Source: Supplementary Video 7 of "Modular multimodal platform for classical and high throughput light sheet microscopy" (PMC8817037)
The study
The authors build a modular light-sheet microscope with interchangeable illumination, detection and sample-mounting modules, and try it on zebrafish embryos and larvae, mouse embryos and 3D cell cultures.

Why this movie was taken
It tests fast volume imaging in the Hybrid mode, where the larva is brought into view inside a plastic (FEP) tube, then held while the light sheet and the piezo-mounted objective move together through depth. The sample is the brain of a 6-day-old zebrafish larva expressing GCaMP6s in all neurons (a calcium sensor, brighter when calcium rises). No stimulus or drug is described. Each volume has 50 planes, 10 ms exposure each. Only one scan direction is shown, so one volume every 2 s (0.5 Hz). The sections follow one another: a slow-motion pass through the brain volume, a single-plane time-lapse, a maximum intensity projection time-lapse, and a projection in which colour codes depth, not signal type. The printed clock appears to be min:s. The colour-to-depth key and scale are not given in the material available.

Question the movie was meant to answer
What does the calcium signal look like across the brain volume and over time at this imaging speed?

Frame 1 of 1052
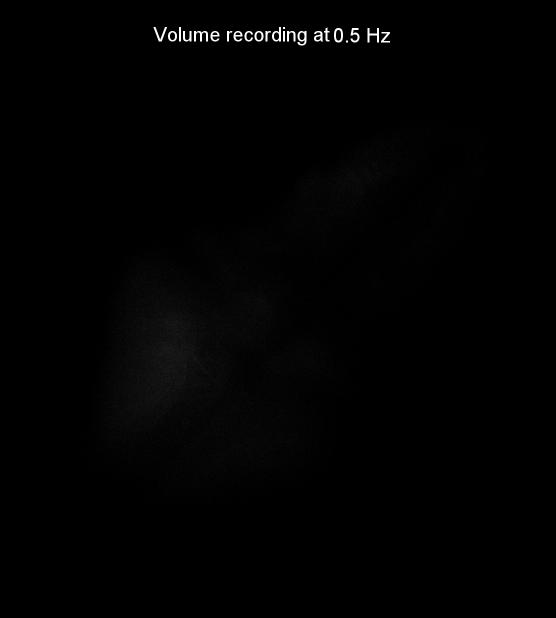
The system is the brain of a living 6-day-old zebrafish larva, in which every neuron carries GCaMP6s in its cytoplasm. When a neuron fires, voltage-gated channels admit calcium, which binds the sensor's calmodulin and raises its fluorescence. GCaMP6s decays over roughly a second or more after a burst, so one volume every 2 s can catch bursts and slow population activity but cannot resolve single spikes. With no stimulus described, the experiment will probe ongoing activity, first plane by plane through depth and then over time.

The frame shows paired brain regions in a roughly dorsal view. I read the two broad lobes as the optic tectum, which receives most retinal input, the smaller paired masses behind them as probably the cerebellum, and the two long limbs as hindbrain flanking the dark, cell-poor fourth ventricle. Signal is very weak and no individual cells are resolved, so this is probably a superficial plane at the edge of the volume, or a fade-in. One side is brighter in both tectum and hindbrain, which fits a tilted larva or one-sided illumination as well as higher calcium. Resting sensor and neuron density also set brightness, so a single frame cannot show who is active.

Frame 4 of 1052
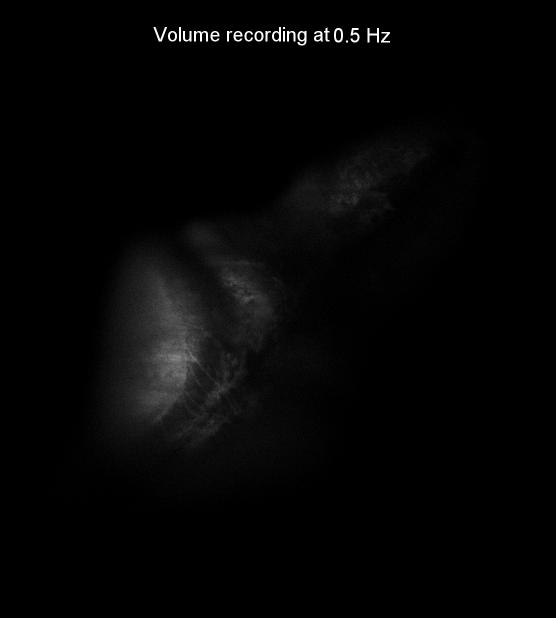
The light sheet has moved from the blurred surface into neural tissue, so the new structures mark depth rather than growth or a burst of firing. The nearer tectal lobe now separates into a dense, diffuse zone, probably neuropil where retinal axons meet tectal dendrites, and a looser row of signal toward the midline. Thin processes bridge the dim gap between them. One is clear at first, then several appear as the plane shifts. They are probably neurites of periventricular tectal neurons, which are known to send a primary process into the neuropil. Axons from the torus longitudinalis, a midline input to the tectum, are an alternative.

Behind it, the presumed cerebellum and the same-side hindbrain gain a granular texture, consistent with cell bodies or fine neuropil. The opposite side stays faint and featureless, which favours a tilted larva over higher calcium on one side, though weaker illumination there could contribute. The gradual appearance of structure also favours a superficial starting plane over a simple fade-in.

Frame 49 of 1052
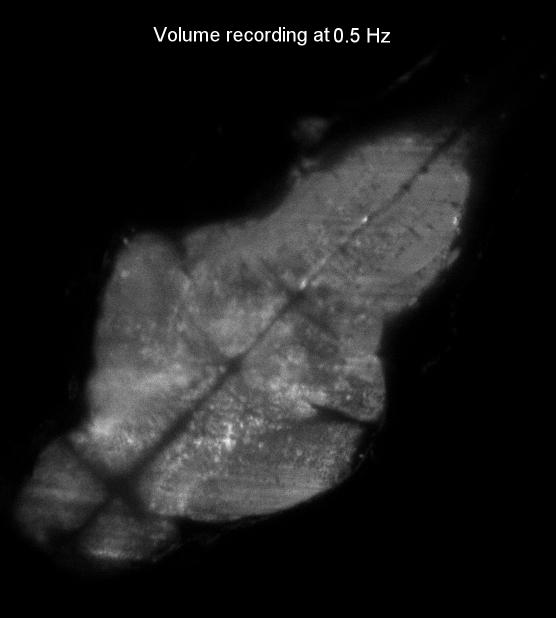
The sweep carries on ventrally, so these changes follow brain architecture rather than calcium over time: 50 planes at 10 ms need at least half a second, little time for GCaMP6s to change.

In both tectal lobes, smooth outer neuropil borders a granular zone of somata in radial rows. This periventricular layer supports my reading of the earlier thin processes as its neurites. The far tectum and cerebellum brighten only as the plane deepens, confirming a tilted larva. Some cells there look like rings, as expected for a sensor largely excluded from the nucleus. The hindbrain closes beneath the fourth ventricle, with cell-rich tissue near the midline and smoother neuropil laterally.

By the current plane, the spinal cord has dropped out, paired forebrain lobes (probably telencephalon) have appeared, and the tissue between the tectal lobes is probably tegmentum. Scattered bright cells in the cerebellum, hindbrain and midbrain may be active or simply rich in sensor; one pass cannot separate these.

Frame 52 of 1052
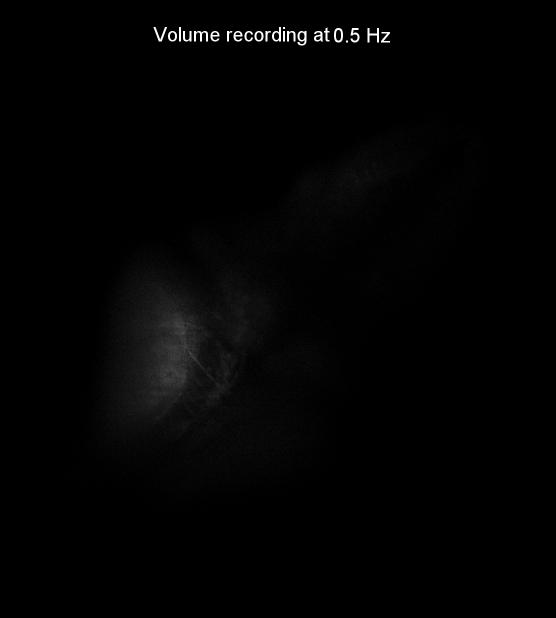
The brain has not fallen silent. The section has jumped from midbrain depth back to the dorsal surface, and the same volume is being shown again. Firing could not account for the change: GCaMP6s takes about a second or more to decay and keeps some resting fluorescence, yet forebrain, tegmentum and bright midbrain somata vanish together in one step, and the faint superficial outline of tectum and hindbrain replaces them. Its return at the 50-plane interval supports the earlier reading of a shallow start over a fade-in.

These planes are identical to those at the start of the movie, noise included, so this is a replay and no further time has passed for the larva. The nearer tectal lobe therefore comes into focus first again, and the same fine processes cross the dim gap toward the midline. Their return says nothing about whether they are stable; they remain probable neurites, either tectal or from the torus longitudinalis. Nor can the matching planes separate calcium changes from anatomy, because they come from a single moment.

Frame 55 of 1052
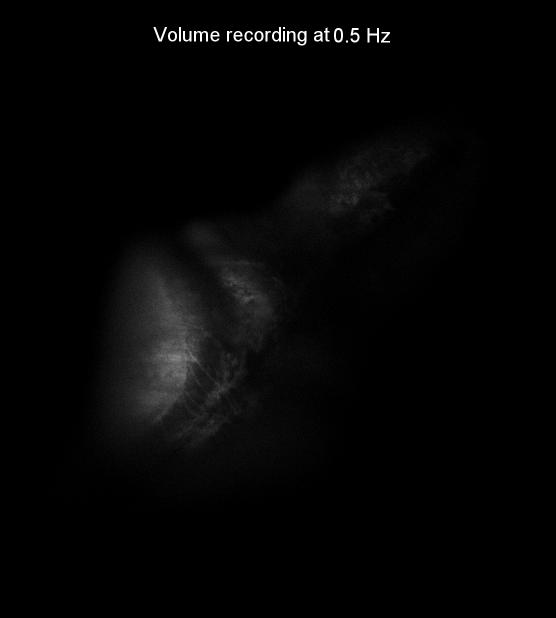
The plane is moving deeper into the nearer half of the brain, and the structure it meets is anatomy. Three planes take about 30 ms of acquisition. In other work GCaMP6s needs on the order of 100 ms or more to peak, so brightening this fast across tectum, cerebellum and hindbrain together is mostly depth.

In the nearer tectum, one dominant process has become a set of fine, roughly parallel ones, joining the neuropil edge to a clumpy row of signal toward the midline, probably somata. Because this pass replays the first volume, meeting the same order again adds no new evidence. Such an array fits neighbouring periventricular neurons each sending a neurite into the neuropil, though torus longitudinalis axons could look similar; these are known to run into the most superficial tectal layer (PMC7886788). Radial glia also span the tectum but should lack a neuronal sensor.

The presumed cerebellum gains a granular band and the same-side hindbrain a speckled patch, probably somata among neuropil. The far side remains nearly dark, as the tilt predicts. No firing can be identified here.

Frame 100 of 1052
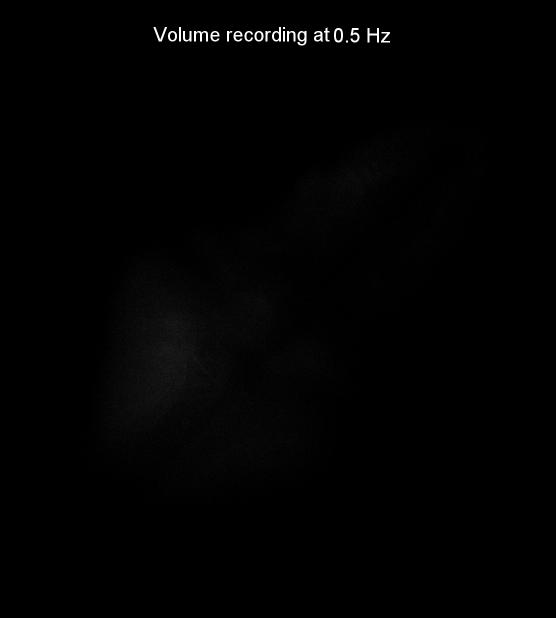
The brain has not gone quiet: the section has again reached ventral midbrain and forebrain and returned to the faint dorsal surface. The same regions drop out at once, as at the previous reset, and the interval again matches about 50 planes. It is still the one volume on repeat, so any bright cell here shows its state at a single moment.

Seen again, the volume shows neuropil lateral to radially ordered somata in each tectal lobe. Each half of the presumed cerebellum contains a cluster of bright cells, the nearer appearing several planes before the farther, as the tilt predicts. That symmetry suggests a shared cell population, probably granule or Purkinje cells, with high sensor content or sustained calcium. Bright cells also cluster where the hindbrain limbs join behind the fourth ventricle, and others are scattered through the hindbrain. Deeper, ring-like somata flank the midline in the probable tegmentum.

Dark bands across tectal neuropil follow the light path, so they are probably shadows rather than silent tissue. Activity remains unproven until the same cells are compared over time.

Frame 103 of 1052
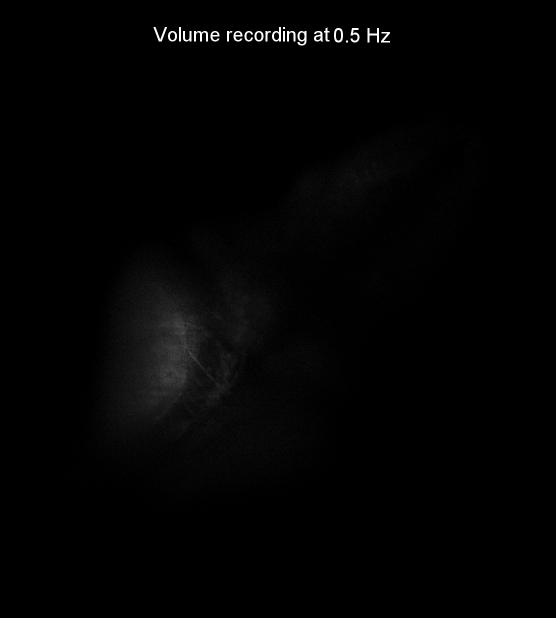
The nearer tectum is again the first tissue to come into focus as the same volume begins a third time. Its neuropil brightens most along the edge facing the midline, while cerebellum and hindbrain gain only faint haze and the far side stays almost dark. Three planes cover about 30 ms, so this is depth, not a burst of firing.

The same straight process again crosses the dim gap, faint at first and then distinct, ending near the clumpy signal by the midline. Since this is a replay, its third appearance is the same observation, and the movie has not yet shown whether it persists. A neurite or small bundle seen by its resting sensor is still the likeliest reading, because it forms part of an ordered array between neuropil and presumed somata; a transient in one neurite cannot be excluded from a single view. Its origin, tectal or torus longitudinalis, remains open. The brighter patches within the neuropil could reflect denser arbors, uneven light or local synaptic calcium, and one moment cannot tell which.

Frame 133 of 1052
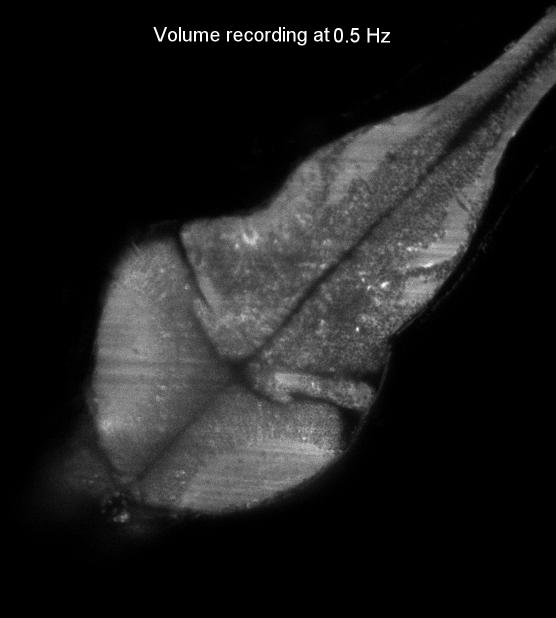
The brain is still being sectioned rather than caught in a burst of firing: thirty planes take about 0.3 s, and this is the same volume as before, so regions appear in the same dorsal-to-ventral order. As the plane deepens, the fine processes beside the nearer tectal neuropil give way to dense radial rows of somata. The farther lobe follows with the same order, its processes appearing before its rows and neuropil. This continuity favours periventricular neurites, though torus longitudinalis axons could still contribute dorsally.

The bright cells of the nearer cerebellum leave the plane first and the farther ones later, where smooth signal, probably cerebellar neuropil, takes their place. The hindbrain closes along its midline, and a bright forebrain edge, possibly habenula or dorsal telencephalon, emerges ahead of the tectum.

A few hindbrain spots far outshine their neighbours, including a horseshoe-shaped signal larger than nearby somata, probably a cell cluster or one large neuron. They may hold high calcium or simply more sensor; only views of one depth at different times can separate these, and a replayed volume offers none.

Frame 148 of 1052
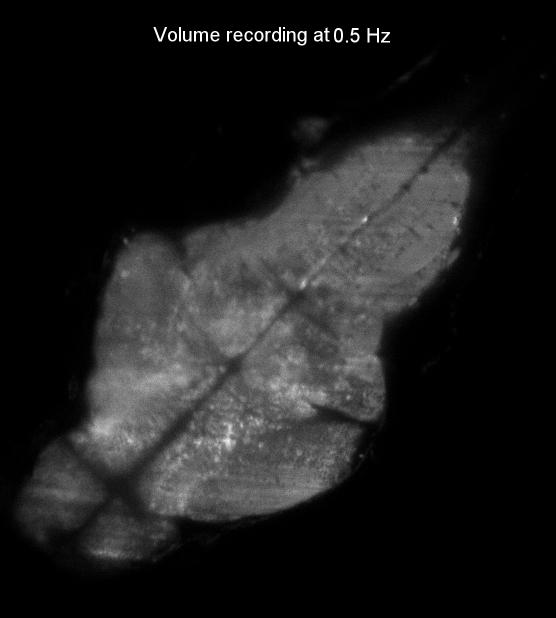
The replayed sweep is passing from the hindbrain's soma-rich dorsal part into its ventral neuropil. The granular cell zone beside the midline shrinks as smooth neuropil spreads inward, earlier on the nearer side, as the tilt predicts. In larval zebrafish, hindbrain somata lie mostly dorsomedially and their axons and dendrites ventrolaterally, so this is anatomy; fifteen planes take about 0.15 s. Dark slits and spots in the neuropil are probably blood vessels, which lack a neuronal sensor. A few bright points at the midline could be ventral midline neurons, perhaps raphe, or commissural axons.

The spinal cord leaves the plane while the paired forebrain lobes come into focus. Between the tectal lobes, clustered bright somata appear beside the midline, most clearly on the farther side, probably in tegmentum or deep periventricular layers. Earlier horseshoe-shaped and spot-like hindbrain signals fade within a few planes, too fast for GCaMP6s decay, so the section has left those cells. The bright midbrain cells look the same in every pass only because one volume is shown three times, so whether they are active remains open.

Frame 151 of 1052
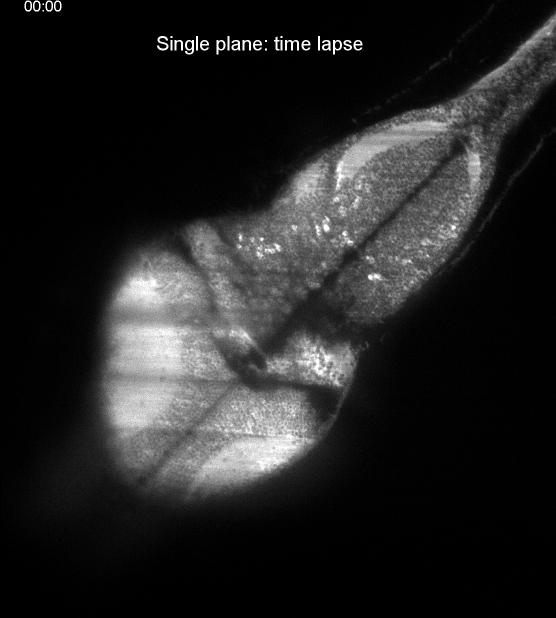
The brain has not surged in activity. The movie has left the depth sweep for a single, more dorsal plane followed over time, and the clock reads 00:00. The forebrain lobes are gone, the spinal cord is back in section, and display contrast may also differ, so brightness cannot be compared with the sweep. With depth now fixed, a change within one cell can count as evidence of calcium, provided the larva stays still.

The plane suits that test. Lateral neuropil in both tectal lobes borders somata whose dark centres form a honeycomb, as expected for a sensor largely excluded from nuclei. The farther cerebellum shows similar, brighter somata, while the nearer one forms a smoother band, consistent with the tilt. Bright somata cluster in the hindbrain, mostly on the nearer side; they may be active or simply sensor-rich, so they serve as a baseline. Dark bands across the nearer tectum are probably light-sheet shadows, not silent neuropil.

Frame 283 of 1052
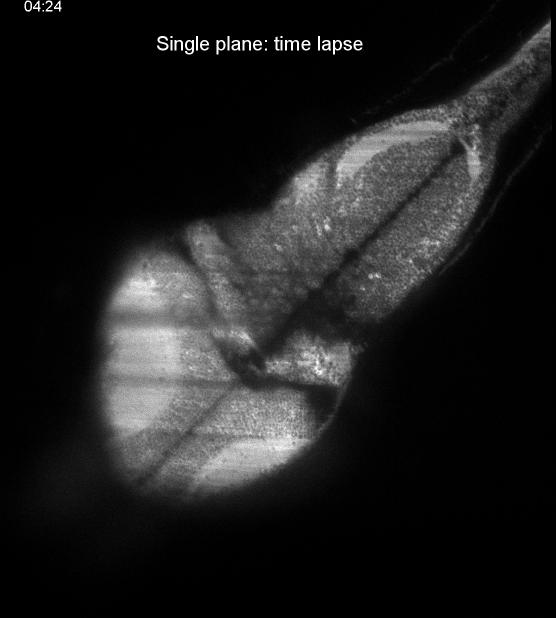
A group of hindbrain neurons is changing its calcium together, the first convincing activity in this movie. Just behind the nearer cerebellum, somata that began bright dim within about 20 s, then flare at about 00:54, 01:28 and 01:48, go quiet for nearly two minutes, and light up as a group again around 03:40–04:00. Not every cell joins every flare. Bleaching cannot restore signal, and a depth shift is unlikely because the surrounding tissue keeps its architecture. The neurons probably share input or excite one another, firing in bursts that open calcium channels. In other larvae, an anterior hindbrain region paces alternating left and right turns (PMC4841782), but no behaviour is recorded here.

Cells at the rear of the fourth ventricle burst on a different schedule, at about 00:52, 01:28, most strongly at 02:10, and again at 03:12 and 03:40. A small spot at the nearer hindbrain margin also flashes near 00:32, 01:24, 02:12 and 02:48. Other bright hindbrain somata persist but dim, leaving sensor content or sustained calcium possible. Tectal neuropil loses about 5–10% in the first half minute and then drifts down slowly, as bleaching or settling after light onset might.

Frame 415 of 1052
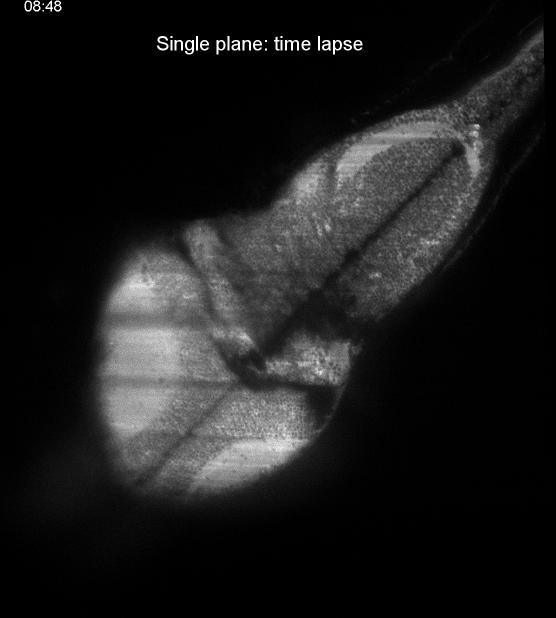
The caudal hindbrain keeps bursting while the anterior hindbrain group stays quiet. At the rear of the fourth ventricle, cells rise at about 04:36, 05:16, 05:40, 06:40, 07:16 and 08:08, the 07:16 burst being the largest and spreading into adjoining neuropil. Each is a separate rise and fall, probably a local burst of calcium entry in neurons whose identity and output the movie cannot show. Behind the nearer cerebellum one cell flashes near 04:44, but the group does not rise together again.

The tectum is not silent either: one patch of nearer tectal neuropil brightens at 05:44 and again at 06:04, each time gone by the next view 4 s later. So local a flash in one spot of the visual map fits spontaneous synaptic activity.

Somata in the farther cerebellum and a bright pair in the farther hindbrain fade over minutes, far slower than GCaMP6s decay. Falling activity or bleaching could explain this, but so can drift. By 08:48 the farther and caudal hindbrain show tissue about two planes more dorsal than at the start, the farther cerebellum about one, and the nearer tectum almost none. The caudal shift is fastest after about 05:00, so the brain has probably tilted slightly.

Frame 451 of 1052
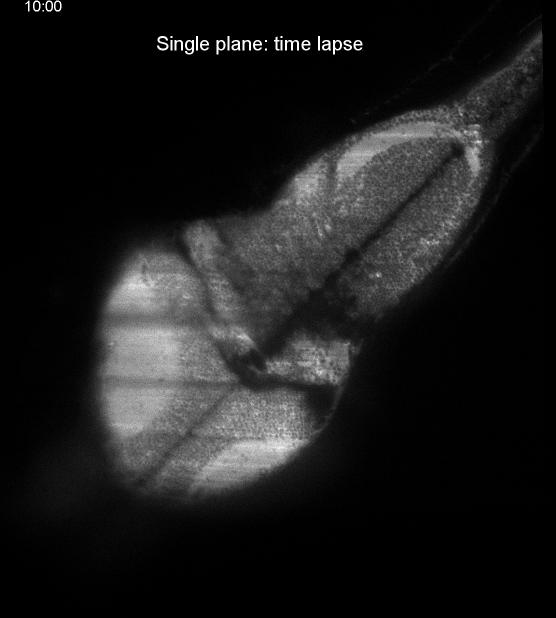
The caudal hindbrain group fires again while most of the brain holds steady. The cells at the rear of the fourth ventricle jump at 09:20, fall over the next 10 s, rise weakly at 09:36 and are near baseline by 10:00. After the earlier rises this makes recurring bursts of calcium entry much more likely than depth shifts, since the neuropil beside them keeps its shape and also brightens slightly with them. The intervals between bursts, from under half a minute to over a minute in this plane, are too uneven to call a strict rhythm.

Near 09:36–09:44 a lone soma in the farther hindbrain appears to brighten and fade, which could reflect shared input or coincidence. The bright pair nearby persists throughout, and the anterior group behind the nearer cerebellum shows no new joint rise. Somata in the farther cerebellum dim a little further, which still fits drift or bleaching as well as falling activity.

Tectal neuropil is mostly steady, but a patch at the outer edge of the nearer lobe flashes at 09:44 and is gone 4 s later, a second tectal site of brief local activity.

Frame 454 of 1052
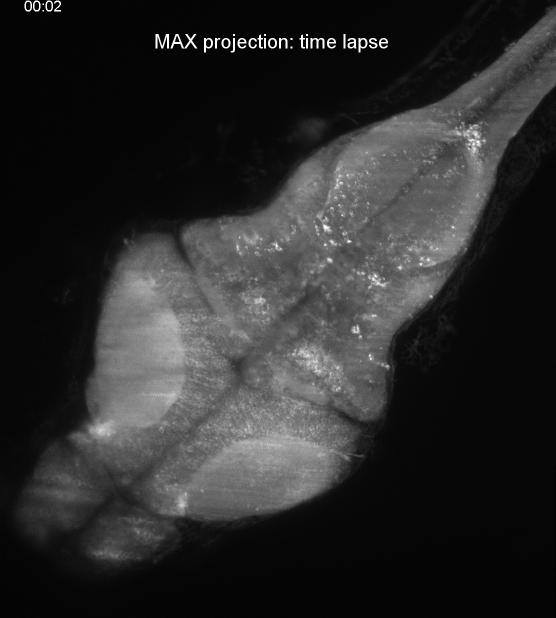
The brain has not erupted into activity. The movie now collapses the whole depth into one projection and the clock restarts at 00:02, so cells from many planes appear together: the forebrain lobes return and the fourth ventricle is covered by deeper tissue. Each point keeps only its brightest signal, which favours active or sensor-rich neurons and hides their depth.

If this replays the same recording, the bright clusters in the anterior hindbrain fit the early state seen in the single plane, before that group dimmed. Bright cells line both sides of the hindbrain, gather in each half of the cerebellum, more strongly on the farther side, and crowd the rear of the fourth ventricle near the group that later burst. A paired spot at the front of each tectal lobe is probably pretectal or thalamic neuropil.

Small depth drifts should now matter less, so the projection can test whether the farther cerebellum's slow dimming was drift. One moment cannot separate calcium from sensor content.

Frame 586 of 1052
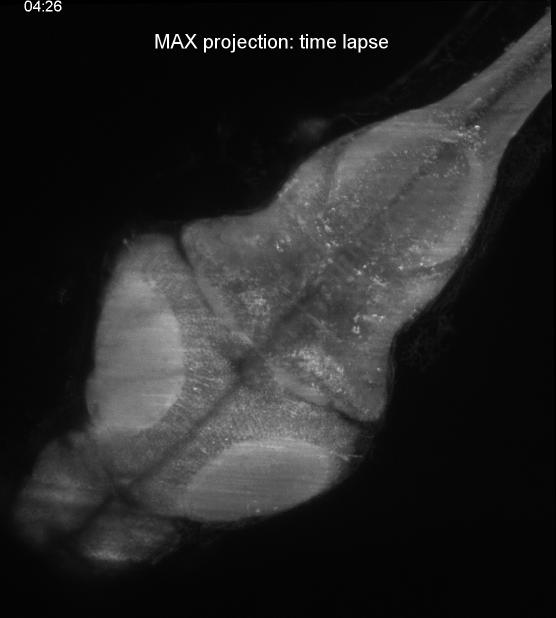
The brain is settling from an early state of high calcium. The paired neuropil at the front of the tectal lobes loses about a fifth of its signal within 20 s and about a quarter by 00:50, while nearby tectal neuropil falls only about 5–10%. A loss this fast and local argues against bleaching or drift. Light-sheet onset probably drove it, then adaptation: 488 nm light-sheet excitation is visible to larvae, which are expected to habituate quickly (PMC3620503). The start of illumination is not shown, so spontaneous activity remains possible.

Small groups then fire repeatedly. The cells at the ventricle's rear burst roughly every 30–40 s, strongest near 02:10. Cells behind the nearer cerebellum flare near 00:58, 01:30, 01:46 and 03:42; cells at the farther cerebellum's outer edge rise at about 01:02–01:50 and 03:38–03:54, partly in step with them. A row of spots at the farther hindbrain margin lights up at 00:10, 01:22, 01:46, 02:26, 02:50 and 03:54. A spot at the mirrored position on the nearer margin fires at 00:30 and then within about 12 s of most of these, suggesting a bilateral population with shared input. One soma at the rear edge of the farther tectum behaves differently, rising from 00:54, peaking near 01:30 and decaying over a minute. Traces match the single plane, so this is the same recording.

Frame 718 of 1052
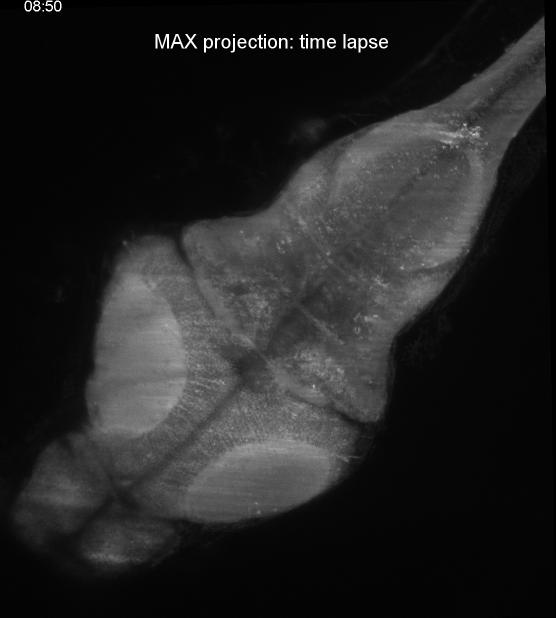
The hindbrain keeps firing in small, separate groups while the larger bright populations go on fading. The group at the ventricle's rear peaks near 04:34, 05:14, 05:50, 06:34, 07:18, 08:06 and 08:42, about every 36–48 s, and streaks of adjoining neuropil brighten at 08:50. The 07:18 burst is the largest, as in the single plane.

The row of spots at the farther hindbrain margin keeps recurring, at about 04:30, 05:06, 05:34, 06:42, 07:22, 08:06 and 08:26, each flash lasting roughly 5–20 s. Its mirror-image spot on the nearer margin fires at 05:14, 06:30–06:46, 07:22, 07:50 and 08:22, usually within about 12 s, while neither side follows the rear group. Two sides sharing a schedule fits paired cells driven by common input, perhaps cranial sensory ganglia or lateral hindbrain neurons, though identity is uncertain. The cells at the farther cerebellum's outer edge light up separately at 06:34 and 07:14–07:42.

Scattered hindbrain somata on both sides dim, a dark midline gap widens behind the tectum and fine fibres crossing the midline, probably commissural, become clearer. I expected the projection to be largely protected from drift, but some tissue may be leaving the imaged depth, so slow fading cannot be read as falling activity alone.

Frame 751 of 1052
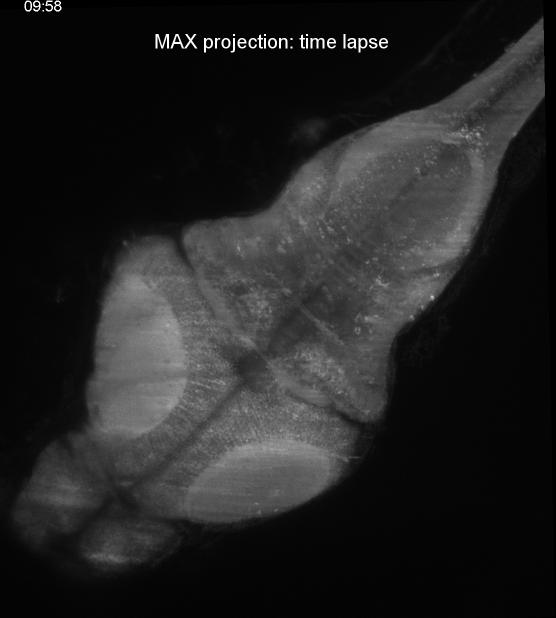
Small groups of hindbrain neurons keep firing in separate, repeated bursts. The row at the farther hindbrain margin flashes again at 09:10–09:26 and is returning at 09:58, and the mirror-image spot on the nearer margin fires at 09:06–09:10, so the two sides again share a moment. Between those flashes, a more caudal spot at the farther margin jumps at 09:38 and is largely faded by 09:46. Such quick reversals, in different cells at different times, fit calcium entry and GCaMP6s decay and cannot be bleaching or slow drift. Their marginal position keeps sensory or ganglion neurons plausible, but unproven.

At the rear of the fourth ventricle, the streaks of neuropil fade after 08:50, while compact somata burst at 09:18 with a smaller rise near 09:38, matching the single plane. A few somata in the farther hindbrain brighten one at a time between 09:06 and 09:50. The anterior group behind the nearer cerebellum shows no joint rise, as in the single plane. The main cerebellar clusters and most tectal neuropil barely change, so this activity stays local.

